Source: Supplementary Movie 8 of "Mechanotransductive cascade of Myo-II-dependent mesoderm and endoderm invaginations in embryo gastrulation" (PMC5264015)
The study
The authors inject liposomes filled with magnetic nanoparticles into living Drosophila embryos and pull on the tissue with an array of micro-magnets, to test what mechanical deformation does to Myosin-II and cell shape in early gastrulation.

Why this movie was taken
The embryo was injected with RNAi against both snail (sna) and twist (twi), two genes expressed in the ventral mesoderm, and was stimulated magnetically. Spider-GFP (green) marks cell membranes, Myo-II-mCherry (red) reports Myosin-II, and the magnetic liposomes are blue. In these experiments the ventral side faces 10 µm iron micro-magnets in a transparent membrane, and the external field is pulsed, 60 s on and 60 s off. Single view by spinning-disc microscopy. The caption gives a duration of 900 s for 156 frames, so about 6 s per frame on average if evenly spaced; the caption notes discontinuities in the movie. No clock or scale bar is visible in the frames supplied.

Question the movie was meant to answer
When sna and twi are both knocked down, what do cell outlines, Myosin-II and the tissue surface do under pulsed magnetic stimulation?

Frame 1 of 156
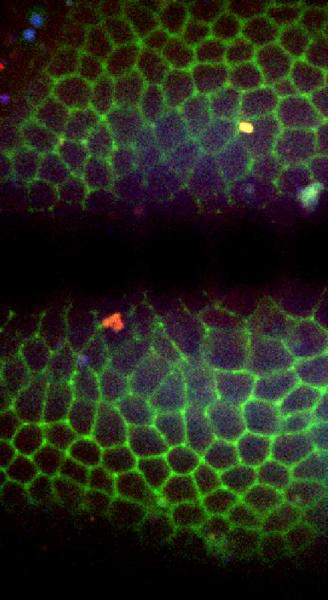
This is the epithelium of an early Drosophila embryo, a single sheet of cells around the yolk, seen at its surface with Spider-GFP on the membranes. Normally, Snail and Twist in the ventral cells drive mesoderm invagination. Snail is needed for pulses of apical Myosin-II. Twist, through Fog and T48, helps stabilise Myosin-II in a medial apical network that contracts, shrinks the apices and folds the tissue inward. Knocking down both genes should remove this drive, so the experiment asks whether rhythmic pulling on magnetic liposomes can recruit Myosin-II and deform the sheet without it.

In this frame most cells form a polygonal mosaic with open apices, as expected of unconstricted tissue. No medial Myosin-II meshwork stands out; the few intense compact spots are probably aggregates or debris. Diffuse liposome signal lies in cells flanking the central band, so the magnetic load is probably concentrated there. Between the two fields the outlines fade and vanish, and several cells on one side look drawn out toward the gap. The missing strip may lie below the focal plane, as in a groove, or be shadowed by the magnets. One frame cannot separate these, so it does not yet show a furrow or a response to force.

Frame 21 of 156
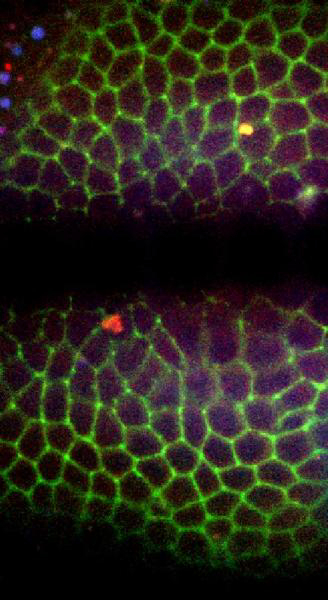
The sheet keeps its neighbour arrangement and most cells keep open apices over these two minutes or so, roughly one on-off magnetic cycle if frames are evenly spaced. Both flanks first drift the same way, then begin to creep toward the shaded strip from opposite sides, by about a fifth of a cell width in all. That is too little, and too evenly shared among cells, to be a fold, but it may be the start of a slow convergence. Beside the gap, some cells on one flank become better resolved while cross-walls on the other blur, which probably reflects a local height or focus change rather than apical constriction.

Myosin-II-mCherry rises slightly, as a haze and as a faint outline along cell borders, with no medial meshwork. Part of the rise comes in a step as membrane background falls, so depth or acquisition could explain it; some border signal may also leak from the bright membrane marker. There is no convincing recruitment yet, consistent with losing Snail and Twist input, though the pull may simply have been too brief.

The gap stays fixed and contains faint, regularly spaced darker patches, which favours shadowing by a row of micro-magnets over a groove.

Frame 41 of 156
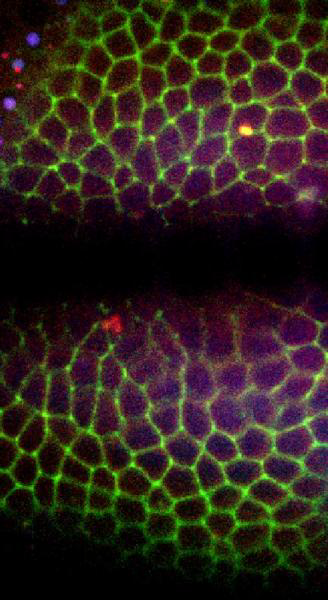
The two flanks creep toward the shaded strip from opposite sides, narrowing the distance between them by about 0.4 of a cell width in roughly two minutes. The compact spots on either side of the strip hold their spacing and hardly move, so the cells slide past them; a roll of the embryo cannot explain this. Neighbours stay together and most apices remain open, so the movement is not apical constriction. The pull of the magnets, or compression from lateral ectoderm, could each contribute; the frames do not separate them.

On one flank, cells beside the strip look more drawn out toward it, with long walls staying sharp while the short cross-walls fade. Stretch would elongate cells this way, but an oblique slice through a sloping sheet would also blur cross-walls. The opposite flank sharpens and lateral outlines grow clearer, mostly in one step midway through the interval, so a height or focus change probably explains much of this.

Myosin-II-mCherry strengthens along cell borders and as haze beside the strip, but much of the border gain comes in that same step, in both flanks. A deeper section is therefore likelier than recruitment, and no medial meshwork forms.

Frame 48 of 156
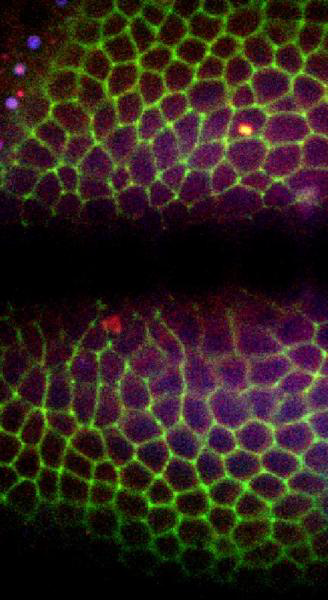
Both flanks now draw toward the shaded strip about twice as fast as before, closing the distance between them by about 0.3 of a cell width in some 40 s, less than one 60 s half-cycle of the field. One flank moves more than the other, but both move inward, past surface particles that stay put, so this is displacement of the sheet rather than a roll. Its speed-up could follow the magnetic pull, though no field record shows when the field was on.

The cells keep their neighbours and open apices, and the small apices, including a triangular one among larger neighbours, do not keep shrinking. Sustained apical constriction is therefore not under way there, as expected without Snail and Twist input, and the inward movement is shared by whole fields of cells.

Myosin-II-mCherry outlines the cell borders around darker interiors and adds a haze beside the strip, both little changed over this interval. No medial meshwork forms.

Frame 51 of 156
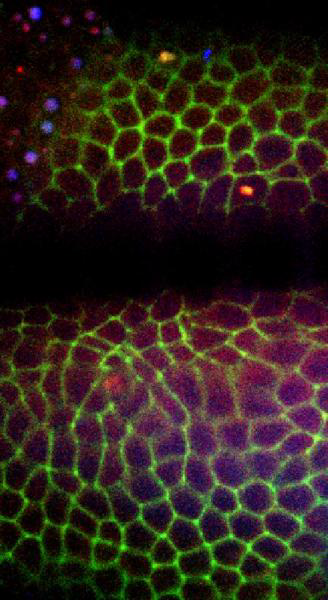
The whole sheet now slides across the fixed dark strip as one piece, probably because the embryo rolls. Both flanks move the same way by almost two cell widths, in progressively larger steps, with neighbours and most apices unchanged. The surface particles move with the cells by nearly the same amount, so the whole embryo shifts under the magnets, not just the epithelium. One flank passes under the strip while intact cells emerge on the other, which strongly supports a magnet shadow over a groove. The slow approach of the flanks is a separate movement: one flank had been moving against the direction of this roll, and the two still come slightly closer during it.

The move uncovers arched, closely spaced walls and wedge-shaped cells around the Myosin-II-rich clump, with sharper polygonal outlines beyond. The arch travels with the cells, so it belongs to the tissue. It probably marks a local dip or slope cut obliquely, which would also explain the drawn-out cells seen earlier. Whether magnetic pulling made it is unclear.

Myosin-II haze is strong in this region and borders are outlined, but there is still no medial meshwork.

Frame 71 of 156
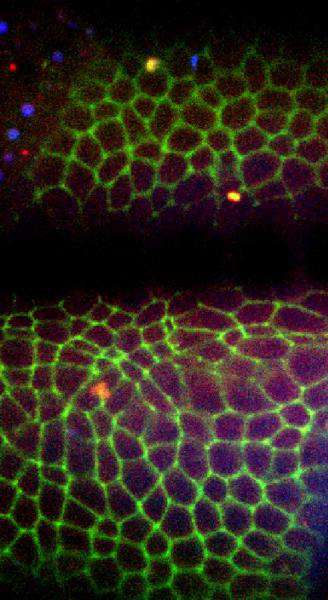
The roll dies away within about 20 s, and the flanks then resume closing on the strip from opposite sides while the epithelium still does not invaginate. The distance between them falls by nearly one cell width over these two minutes, the fastest sustained approach so far, and cells slide past surface particles whose spacing barely changes. Neighbours are kept and no band of apices shrinks, so whole fields of cells are being displaced and slightly flattened; magnetic pull or compression from the lateral ectoderm could each contribute. In the last frame both flanks start back in the direction they rolled from.

Around the arch, cells first lose their cross-walls, then regain closed outlines in one abrupt step that also shifts the embryo along its axis, sharpens the clump and softens the opposite flank. Cells cannot remodel that fast, so this is a focal or position change, probably at a movie discontinuity. It supports reading many drawn-out shapes as oblique cuts. Small cells still crowd the arch crest, and cells bordering the strip lie flattened along it.

Myosin-II along cell borders weakens in that same step, so its earlier strength was at least partly a matter of depth. No medial meshwork appears even in sharp focus. The clump also shines in the membrane channel and stays put while cells pass, so it is probably debris on the embryo's surface.

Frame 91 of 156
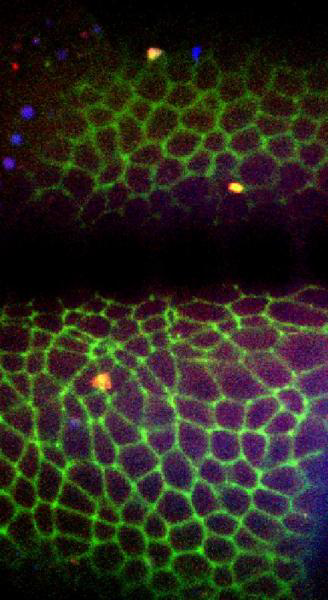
The whole embryo rolls back almost to its first position, waits, then rolls out again. Over about 40 s both flanks move back across the strip by nearly two cell widths, hold for roughly half a minute, and then return, ending slightly short of where they began. Surface particles make the same excursion, so this is movement of the embryo with its envelope, not recoil of the sheet alone. The outward roll and this return began about 130 s apart, and the second outward roll followed about 80 s later, if frames are evenly spaced; that does not fit a regular 60 s on, 60 s off cycle well. Magnetic pull on the loaded embryo remains possible, as does handling or repositioning.

Cells keep their neighbours and largely their apical shapes. The crowded cells beside the strip pass back under the shadow and then reappear with the same pattern, further support for shadowing. Throughout the rolling, the flanks keep approaching each other, by more than half a cell width in all. Around the arch, cross-walls change with position and recover, favouring an oblique cut over remodelling.

Myosin-II haze is strongest near the strip, with weak border outlines, but no medial meshwork forms even after this large displacement.

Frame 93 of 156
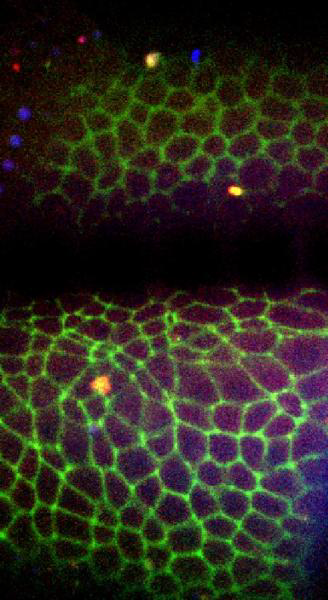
The embryo keeps rolling in the outward direction it took up about 40 s earlier; it does not reverse. In roughly 12 s both flanks move the same way by only about a tenth of a cell width, slightly more in the second step than the first. Cells along one border go on emerging from beneath the magnet shadow while the opposite flank moves toward it, and surface particles travel with them.

This is the slow end of the second outward roll, with a slight quickening rather than a fresh pulse. Two small steps without a field record cannot tell a magnetic pull from slow drift.

Cells beyond the arch keep their neighbours, apical areas and closed outlines as they move, so the sheet is being carried rather than contracting. Myosin-II remains a haze with faint border outlines and no medial meshwork. That fits the loss of Snail and Twist input, although 12 s is too short to exclude a delayed response.

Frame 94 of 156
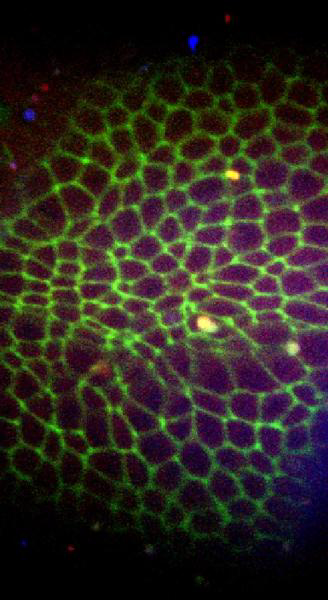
The epithelium proves continuous across the former dark strip, with closed membrane outlines and no invaginated furrow. The strip vanishes in a single step, too abruptly for tissue movement, so the magnet array was probably moved away at a discontinuity; the true interval may well exceed 6 s. This essentially settles shadowing over a groove.

Many uncovered cells are small and flattened along the strip's axis, with apices about a quarter smaller than those of the flanks, and the slanted, blurred walls of the old arch persist beside them. Compression between the approaching flanks or a shallow dip could explain both, but the moment they formed is hidden. The flanks also sit roughly 0.4 of a cell width closer, continuing their earlier approach across the missing time.

The cells have also slid along the axis by about half a cell width past particles that keep their spacing, so the old clump is probably debris on the surface rather than part of the tissue.

Myosin-II outlines the small uncovered cells along their borders, in proportion to the crowded membrane, and otherwise forms a haze. No medial meshwork is visible, consistent with loss of Snail and Twist input.

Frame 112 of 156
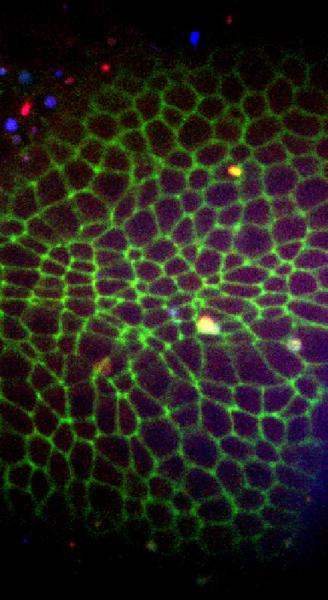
The flanks draw closer together over these roughly 108 s (if frames are evenly spaced), but the epithelium does not invaginate. Cells on both sides move toward the midventral region, narrowing the distance between them by about half a cell width, and the whole sheet also slides along the axis by about 0.4 of a cell width before slowing and slipping slightly back. The clump and bright spots stay nearly fixed, so the cells really move beneath them.

Opposed movement past surface particles of constant spacing is neither rolling nor foreshortening by tilt. It continues the approach seen while the array was in place, so relaxation after the array left cannot be its whole cause. In snail mutants the lateral ectoderm shortens and moves without a furrow (PMC8896829); such compression is a good candidate here, though the frames do not show it directly. Midventral apices lose roughly a tenth of their area, mainly by flattening, and the small cell ringed by larger neighbours persists; that is modest, unlike progressive apical constriction.

Myosin-II is slightly fainter, still a haze with weak border outlines and no medial meshwork. Earlier stimulation has therefore left no visible delayed recruitment, fitting a requirement for Snail and Twist input.

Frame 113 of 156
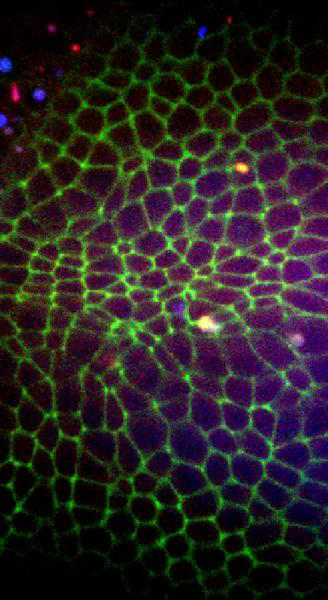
The epithelium is carried mainly along its axis as one sheet rather than contracting. Cells in both flanks and in the midventral region move together by roughly a third to a half of a cell width, back the way they had slid before, keeping their neighbours. The flanks do not approach further; they sit about a tenth of a cell width farther apart. The small cell ringed by larger neighbours and the flattened midventral cells travel along without shrinking, arguing against constriction starting here.

The shift comes in a single step, while the bright clump stays put and other particles move differently, even in the opposite direction. So the tissue must have slid beneath the surface particles, probably during an unseen gap longer than 6 s. Cell outlines also extend farther at both lateral margins, as a slightly deeper section through the curved embryo would show, so the focus probably changed as well.

Myosin-II haze rises across the midventral cells, but the liposome signal rises with it, suggesting a change in focus or acquisition rather than recruitment. Border outlines keep about the same contrast and no medial meshwork appears, still consistent with missing Snail and Twist input.

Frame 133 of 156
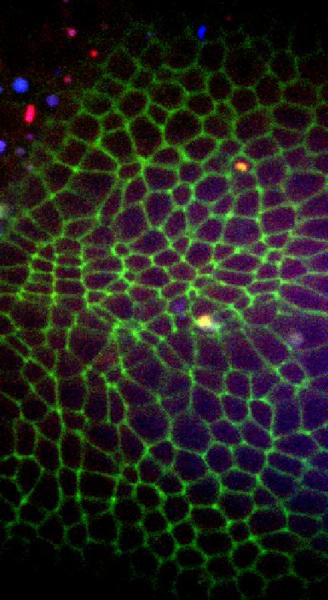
The two flanks again draw gently toward the midventral region, without apical constriction or invagination. Over about two minutes, if frames are evenly spaced, the distance between them falls by roughly half a cell width, gradually and with more displacement in outer cells of one flank. The approach therefore resumes at nearly its earlier speed after the shift in the last note.

Midventral cells stay nearly in place and keep their flattened shapes, and the small cell ringed by larger neighbours does not shrink. The flank cells instead flatten by about 4 to 7 per cent across the axis, so the strain lies in the lateral sheet rather than in a contracting ventral band. Surface particles keep their spacing, so a tilt of the curved embryo is an unlikely cause. Compression driven by the lateral ectoderm would push cells inward like this, with the uncontracted midventral cells resisting; passive relaxation remains possible.

Myosin-II haze fades slightly along with the liposome signal, mostly early, while weak border outlines persist and no medial meshwork forms. Slow convergence here therefore occurs without visible Myosin-II recruitment, consistent with missing Snail and Twist input.

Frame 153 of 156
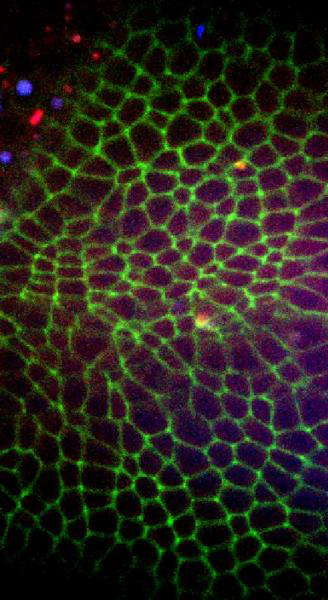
The two flanks keep drawing slowly toward the midventral region, still without apical constriction or invagination. Over about two minutes, if frames are evenly spaced, the distance between them falls by about 0.35 of a cell width, slower than in the previous two minutes, while the flattened midventral cells barely move and keep their neighbours. The small cell ringed by larger neighbours flattens slightly but does not shrink. Flank cells again flatten across the axis by about 3 to 6 per cent, and midventral apices lose no more area than they do. As before, this suggests compression of the lateral sheet rather than an actively contracting ventral band.

Along one side of the midventral region, outlines fade and cells look more drawn out. A deepening shallow dip could do this, but both bright particles on the sheet dim late in the interval, so a focus change probably explains much of it.

Myosin-II haze looks somewhat stronger in that blurred band, but forms no medial meshwork, and border outlines do not strengthen; out-of-focus signal is likelier than recruitment. Near the movie's end, earlier pulling has still produced no visible rescue of Snail- and Twist-dependent contractility.

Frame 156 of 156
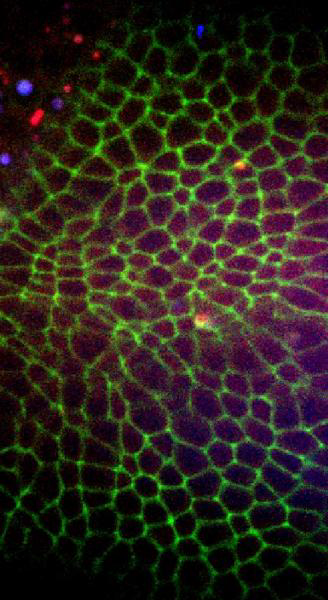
The epithelium ends the movie as an unfolded sheet. Over these last 18 s or so, if frames are evenly spaced, the cells keep their neighbours and the flattened midventral cells and the small ringed cell keep their size. The slow approach of the flanks has not stopped: it adds a few hundredths of a cell width, close to its latest, reduced rate. The blurred, drawn-out cells beside the midventral region stay as they were, so any shallow dip there is not visibly deepening into a furrow.

Myosin-II remains a haze with weak border outlines and no medial meshwork. Across the movie the flanks converged almost throughout, and the embryo rolled back and forth under the magnets, yet neither was followed by medial recruitment or coordinated apical constriction. This fits a need for Snail- or Twist-dependent signalling, probably Fog acting through Rho, to turn deformation into stable apical Myosin-II. This embryo alone cannot prove it: the force on the cells is not visible, and an embryo retaining Twist would be the telling comparison.

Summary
In early *Drosophila* embryos, Snail and Twist normally drive mesoderm invagination: Snail supports apical Myosin-II pulses, and Twist, through Fog and T48, stabilises the contractile network. With both knocked down, this epithelium stayed an unfolded sheet for about 900 s (times assume even spacing). Cells kept their neighbours and mostly open apices, but the two flanks slowly converged on the midventral region from about 45 s to the end: by roughly one cell width before about 280 s, fastest between about 240 and 420 s, and by another 1.3 cell widths after the magnet shadow vanished, slowing but not stopping. Between about 285 and 535 s the whole embryo, with the particles on its surface, rolled out, back and out again under the shadow. The turns came about 130 and 80 s apart, a poor match to a regular 120 s cycle. Near 540 s the shadow vanished, probably because the array was moved, revealing a continuous sheet with small, flattened midventral cells. Near 645 s the sheet slipped along its axis across a discontinuity. Myosin-II stayed a haze with weak border outlines and no medial meshwork. Deformation therefore had no visible contractile response.

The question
The movie answers it partly. Cell outlines remain a closed mosaic with stable neighbours and no progressive, coordinated apical constriction (frames 48, 113 and 156). Myosin-II-mCherry outlines the borders, most strongly around frames 31 to 60, but the changes come largely in steps with focus, and some may be leakage from the membrane marker. An unstimulated double knockdown from the same study also shows border signal. The surface is carried by embryo rolling (frames 49 to 93) and converges almost throughout, but forms no furrow; frames 94 to 156 show this best. In the study's stimulated snail-only knockdown, by contrast, elongated cells meet along a midline band bright with Myosin-II. This supports a requirement for Twist-dependent signalling in the mechanical response. It cannot show that force reached these cells in each pulse: there is no field record, the shadow hid the midventral cells until frame 94, and focus changed. Knockdown strength is also not shown.

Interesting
First, the midventral cells are small and flattened along the axis (frames 94 to 156), without medial Myosin-II. They could be squeezed by the converging flanks, or retain weak Snail or Twist activity. The pattern is clear but its cause is uncertain. Staining for both proteins, laser cuts in two directions and unstimulated knockdown embryos would help separate these.

Second, the flanks converge without a contracting ventral band, both before and after the array is removed. Cells slide past surface particles that keep their spacing, so rolling or foreshortening cannot explain it, and recoil after the array left cannot be the whole cause. In snail mutants the lateral ectoderm shortens and moves without a furrow, which would compress the sheet (PMC8896829); the magnets may have added to this. Three-dimensional tracking of stimulated and unstimulated double knockdowns would test how much.

Third, very small apices sit among large ones, yet the small cell followed here does not shrink steadily. They could reflect variable cell geometry, cells sectioned at different depths, or brief constrictions that failed to stabilise. The size contrast is fairly certain; its origin is not. Segmenting apical area and Myosin-II through z-stacks every few seconds would distinguish these.

